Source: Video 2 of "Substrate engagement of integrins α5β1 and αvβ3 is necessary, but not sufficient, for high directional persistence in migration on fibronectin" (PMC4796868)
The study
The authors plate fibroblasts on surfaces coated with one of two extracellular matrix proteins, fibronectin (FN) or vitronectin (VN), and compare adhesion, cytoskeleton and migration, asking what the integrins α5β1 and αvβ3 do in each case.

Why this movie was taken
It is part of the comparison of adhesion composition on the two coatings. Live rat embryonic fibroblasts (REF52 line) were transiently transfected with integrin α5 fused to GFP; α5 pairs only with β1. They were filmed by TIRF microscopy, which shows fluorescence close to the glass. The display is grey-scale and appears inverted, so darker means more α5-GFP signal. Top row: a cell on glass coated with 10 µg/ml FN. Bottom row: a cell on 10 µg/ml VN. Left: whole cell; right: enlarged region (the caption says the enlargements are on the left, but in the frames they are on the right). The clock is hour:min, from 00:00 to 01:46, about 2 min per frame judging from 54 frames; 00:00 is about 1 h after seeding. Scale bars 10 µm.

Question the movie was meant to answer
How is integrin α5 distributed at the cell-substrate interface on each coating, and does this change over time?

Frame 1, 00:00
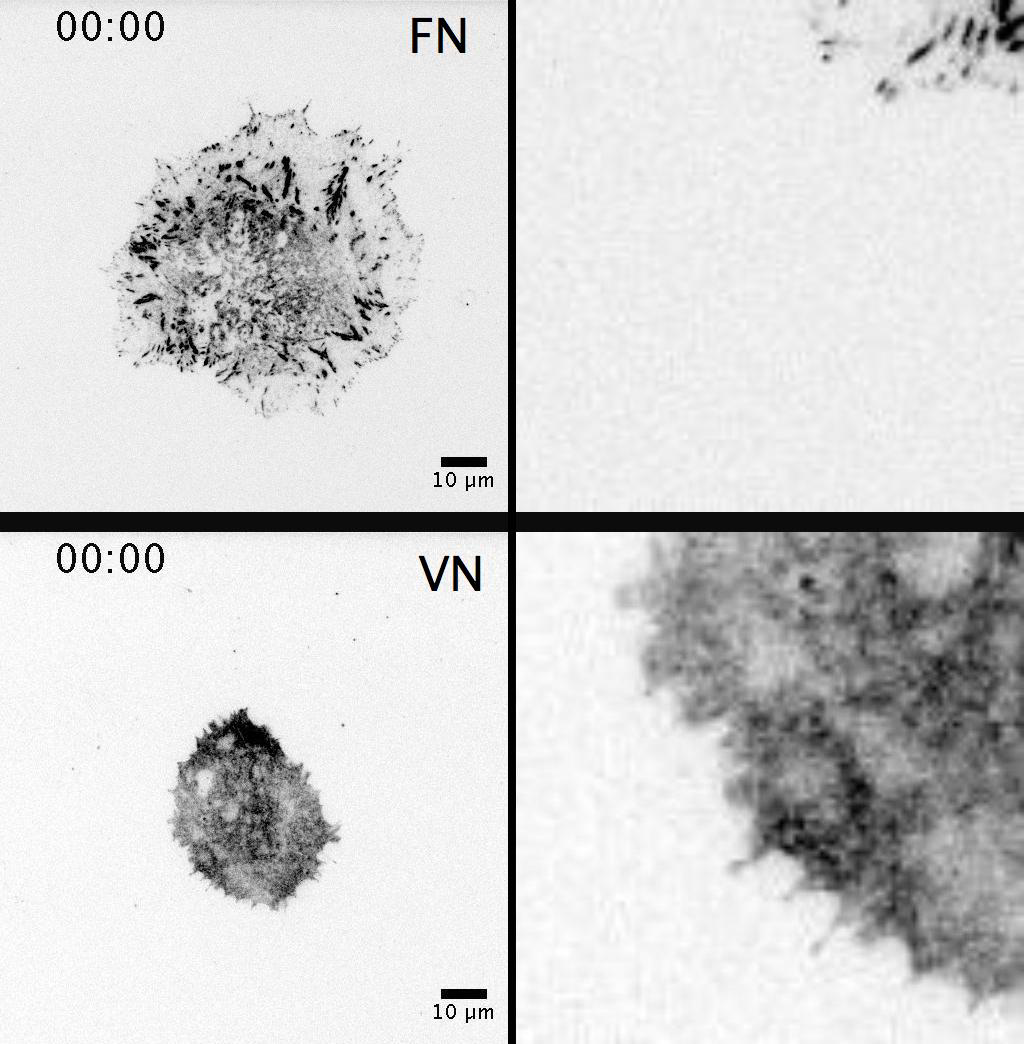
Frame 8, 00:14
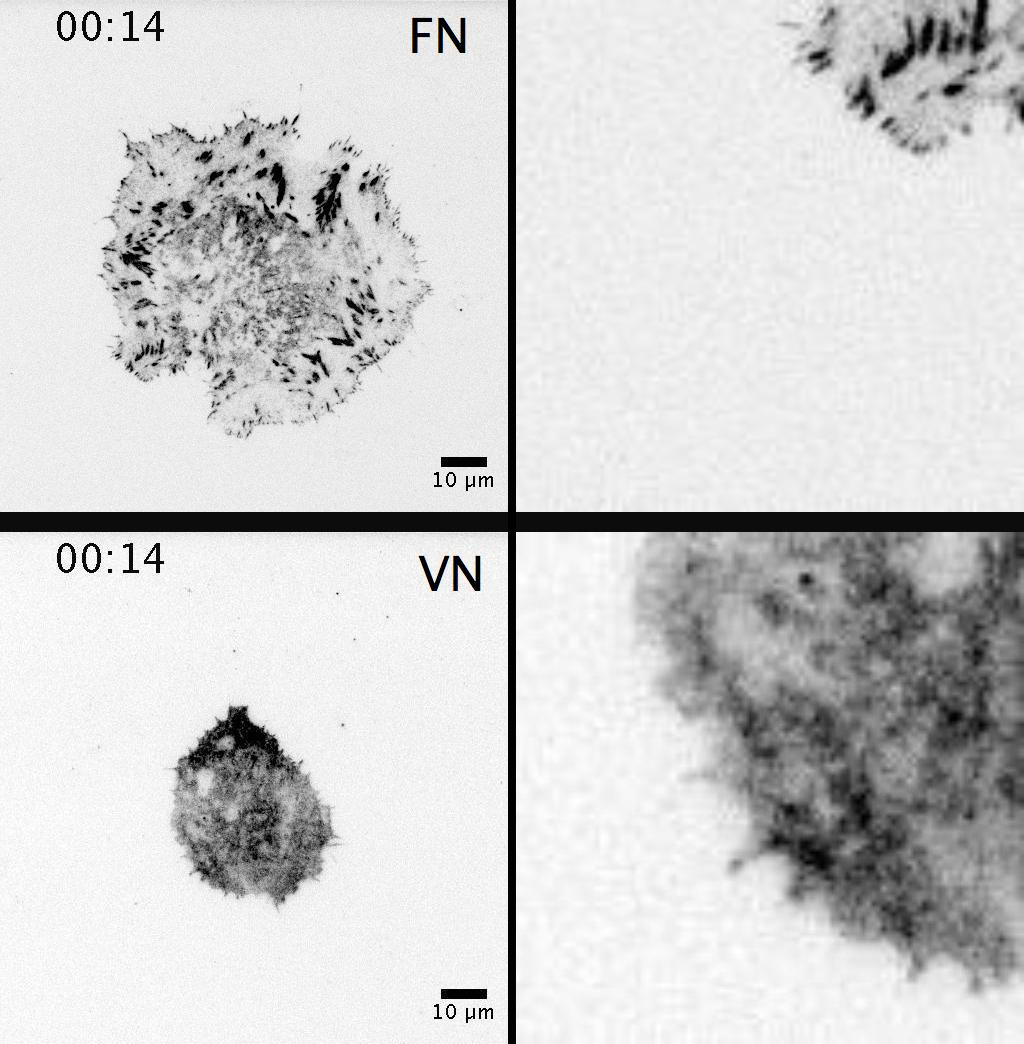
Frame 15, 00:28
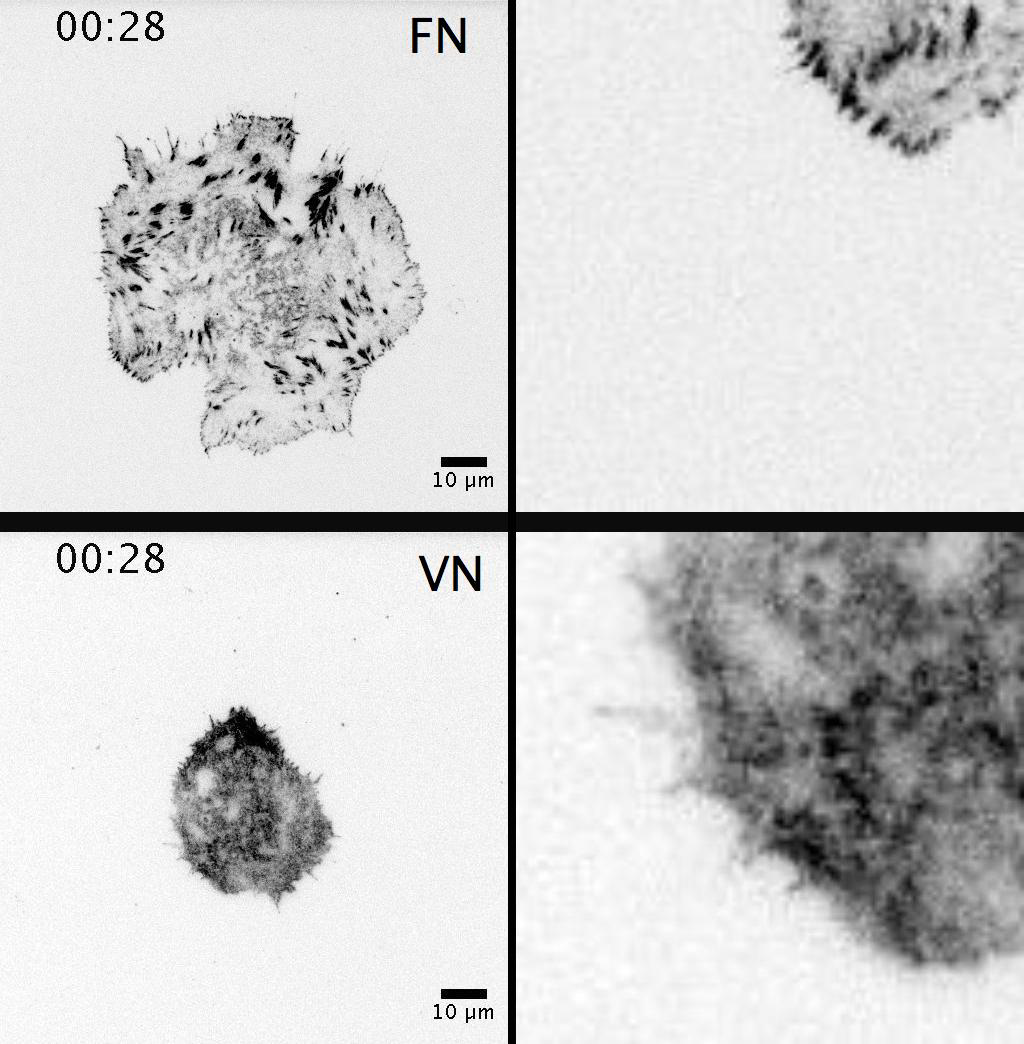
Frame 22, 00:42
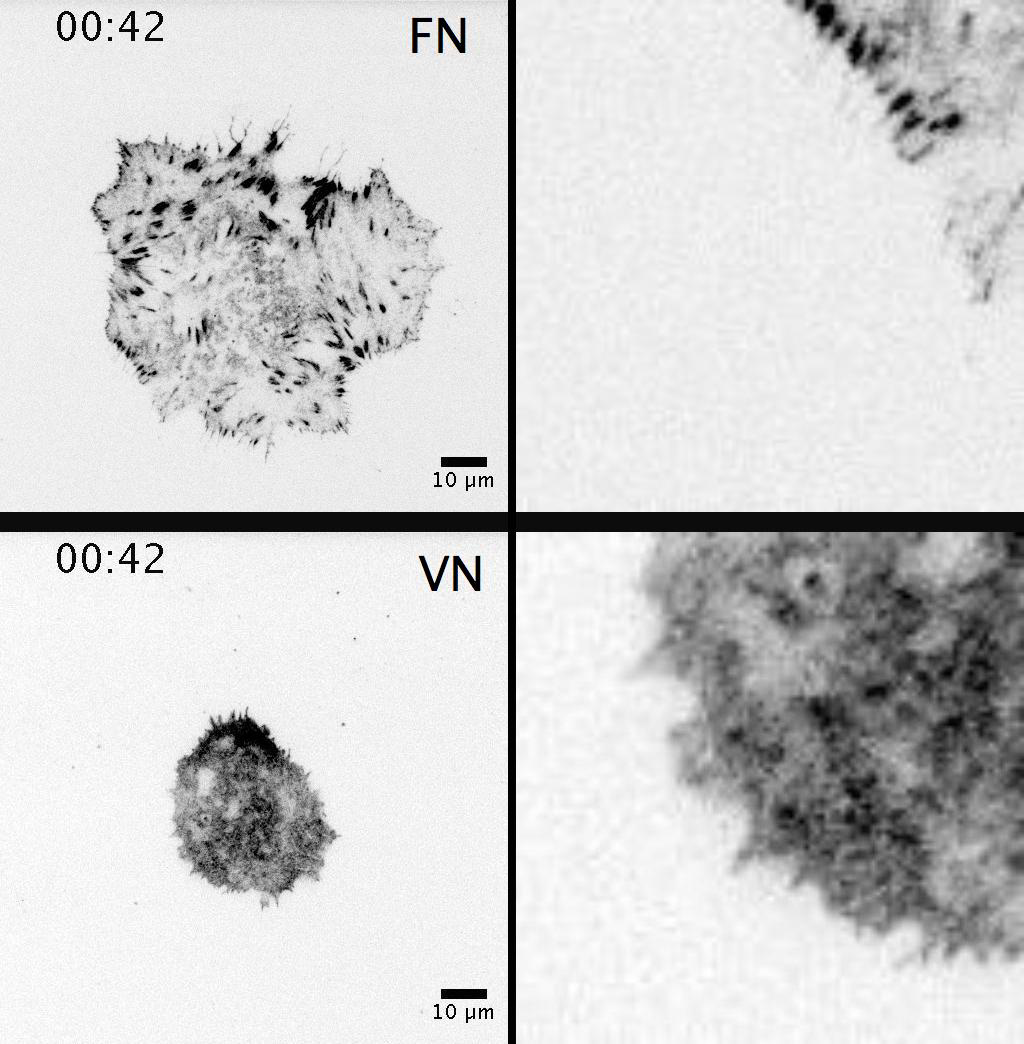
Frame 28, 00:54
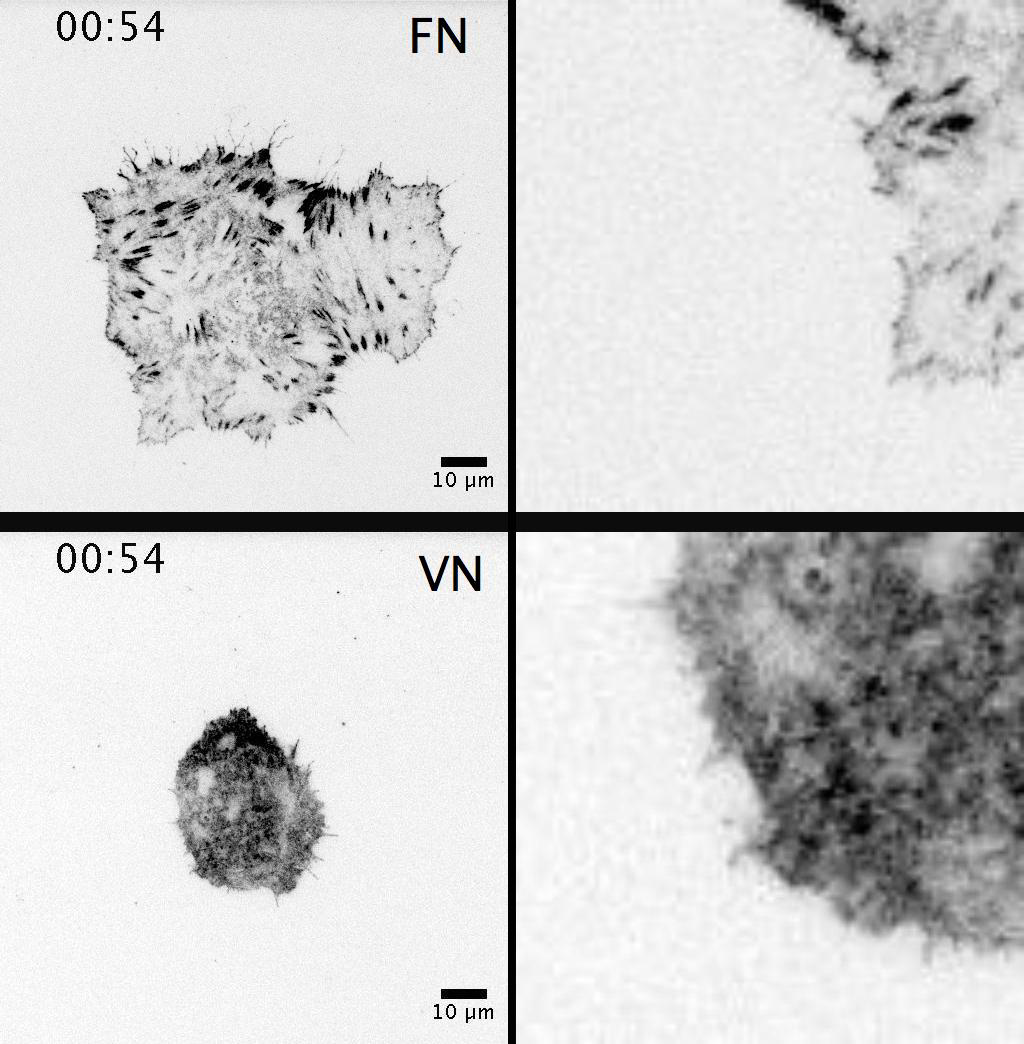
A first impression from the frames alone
Long-lived heavy α5 plaques appear to mark the future rear before the cell starts to translocate. Seen: a heavy plaque cluster sits at the upper right from the first frame, and the upper margin is plaque-rich by about 00:28 to 00:54. Consistent retreat of the upper and right sides and advance of the lower side begin only around 01:00. By 01:20 to 01:46 the retreating side carries the densest α5 band, while the advancing side has mostly fine dots and streaks. Inference: stable, loaded α5β1 adhesions may bias contractility and choose the rear, so the receptor pattern would predict direction before movement shows it. The opposite order is possible, with earlier local retraction building plaques, since the top lobe already collapses by about 00:42. This is one cell.

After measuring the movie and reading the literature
Adhesion-rich cell rear, but no clear lead
In the one spreading fibroblast available, the adhesion-rich upper side does become the rear, but after stage drift is removed the amount of adhesion on an edge did not reliably predict which edges later pulled back (3 of 7 that did had above-median adhesion), and which came first cannot be settled.

The tests this idea needs are many cells filmed as they polarise, and disturbance of plaques or myosin at one edge. Neither exists here: there is one α5 cell on fibronectin. Cause is therefore untested, and what follows is about order in that cell.

The pattern is real. A heavy cluster sits at the upper right from the first frame, and by the end the top margin is about half plaque while the advancing lower edge has almost none. The load also persists, with mid and final patterns correlating at 0.82.

The movie hides a stage drift of about 3 µm, mostly in the first half hour, seen in background specks. Once it is removed, the upper-right cluster is fixed to the glass and sustained translocation, 8.0 µm, begins near one hour, as the reader said.

Plaque load does not pick out the edges that later retreat. Of 24 sectors, seven withdraw clearly in the second half; three had above-median load at the start and three at mid-movie. The right lobe, with almost no plaque, retreats most, a loaded left sector stays put, and a loaded lower-left sector becomes the front. Correlations of load with later displacement are near zero or weakly negative and within chance.

I first read the opposite order, because earlier retraction correlates strongly with mid-movie load (about -0.7). A test with plaque area fixed in laboratory coordinates weakened this to -0.41, and to -0.29 for gain in plaque. Much of it is geometry: an edge that withdraws gathers plaques already inside it. At the upper right this can be watched, as thin lamella vanishes until the edge rests on the cluster and nearly stops.

Some measurements favour the reader. With early displacement held fixed, mid load and late displacement correlate at -0.49; only two of nine later-advancing sectors were plaque-rich; and the whole-cell plaque imbalance points near the future rear by 20 min. Edge displacement swings to a similar direction at nearly the same time, so neither clearly leads.

Other movies cannot test the onset. Of four cells measured, one on fibronectin, already polarised, links dense adhesions to retreat; three on vitronectin do not.

The paper uses this video for α5 clustering, describes sliding trailing adhesions, and argues for direction set by nascent adhesions at the front. Clustered adhesions at the presumed rear of spreading rat fibroblasts on fibronectin are published (PMC7463699). What remains is a live α5 example of a known pattern; the predictive claim is not supported, though one cell cannot exclude a weak lead.

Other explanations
1. Plaques choose the rear (first reader). About 0.2. For: plaque vector near the future rear by 20 min; partial rho -0.49; only 2 of 9 later-advancing sectors plaque-rich at mid-movie. Against: 3 of 7 later-retreating sectors plaque-rich, no better than chance; raw forward correlations null; first-frame vector points left (179°); no perturbation.

2. Earlier retraction builds the plaques. About 0.2. For: rho about -0.7 in edge-following bands. Against: falls to -0.41 with lab-fixed area and -0.29 for gain in area, neither clearly beyond chance.

3. Stage drift. Real, partial: about half of the apparent first 28 min displacement (3.8 raw, 1.8 µm corrected) and all the apparent cluster slide by frame 15. Cannot explain the later 8.0 µm.

4. Bleaching, focus or saturation. About 0.03 as source of the front-rear contrast: both sides share each frame, and thresholds 90, 130, 180 agree (before drift correction). Mean signal does fall, 65.9 to 44.3.

The probabilities of 1, 2 and the committed reading are for the leading cause; they may act together.

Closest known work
Nearest: PMC7463699 (opened). Rat2 fibroblasts spreading on fibronectin form 'elongated, clustered focal adhesions at the presumed cell rear' (Fig. 6, paxillin, fixed); FAK-depleted cells make no stable rear; its introduction ties thick peripheral actomyosin bundles and stable adhesions to the rear. Same: rat fibroblasts, coating, stage, pattern. Differs: paxillin, fixed time points. Left as new: only a live α5 example in one cell, with no established lead.

PMC4167701 (opened): rat embryonic fibroblasts on FN, β3-EGFP; filopodia adhesions mature only where the lamellipodium cycles. Same: cell type, coating, edge dynamics linked to adhesion growth. Differs: β3, filopodia shaft adhesions, protruding edge.

PMC5863766 (opened): Dictyostelium, rear retraction breaks symmetry in a repellent, with myosin II accumulating first. Differs: no integrin plaques, imposed cue.

PMC4796868 (source, opened): trailing FAs slide on FN; front-led direction.

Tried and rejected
- My first conclusion, that retraction precedes and builds plaques, was narrowed: the lab-fixed test shows much of that correlation comes from a band that moves with the edge.
- Uncorrected sector runs superseded by drift correction.
- Lagged load-velocity correlation (uncorrected): within-sector -0.16 to +0.19; uninformative.
- Load at six intermediate windows against remaining displacement: -0.13 to -0.39, none beyond rotation chance (lowest p 0.17). All are negative, the reader's direction.
- Median plaque shift as a drift estimate: gave less than the speck.
- First outlines of other movies leaked and were discarded; the later ones lose part of the S4 VN cell and include a neighbour in S3 VN.
- Following single plaques by overlap: upper clusters merge by about frame 37.
- Sectors of one cell are not independent, and 12-36 rotations limit p to 0.03-0.08, so a weak lead could be missed.

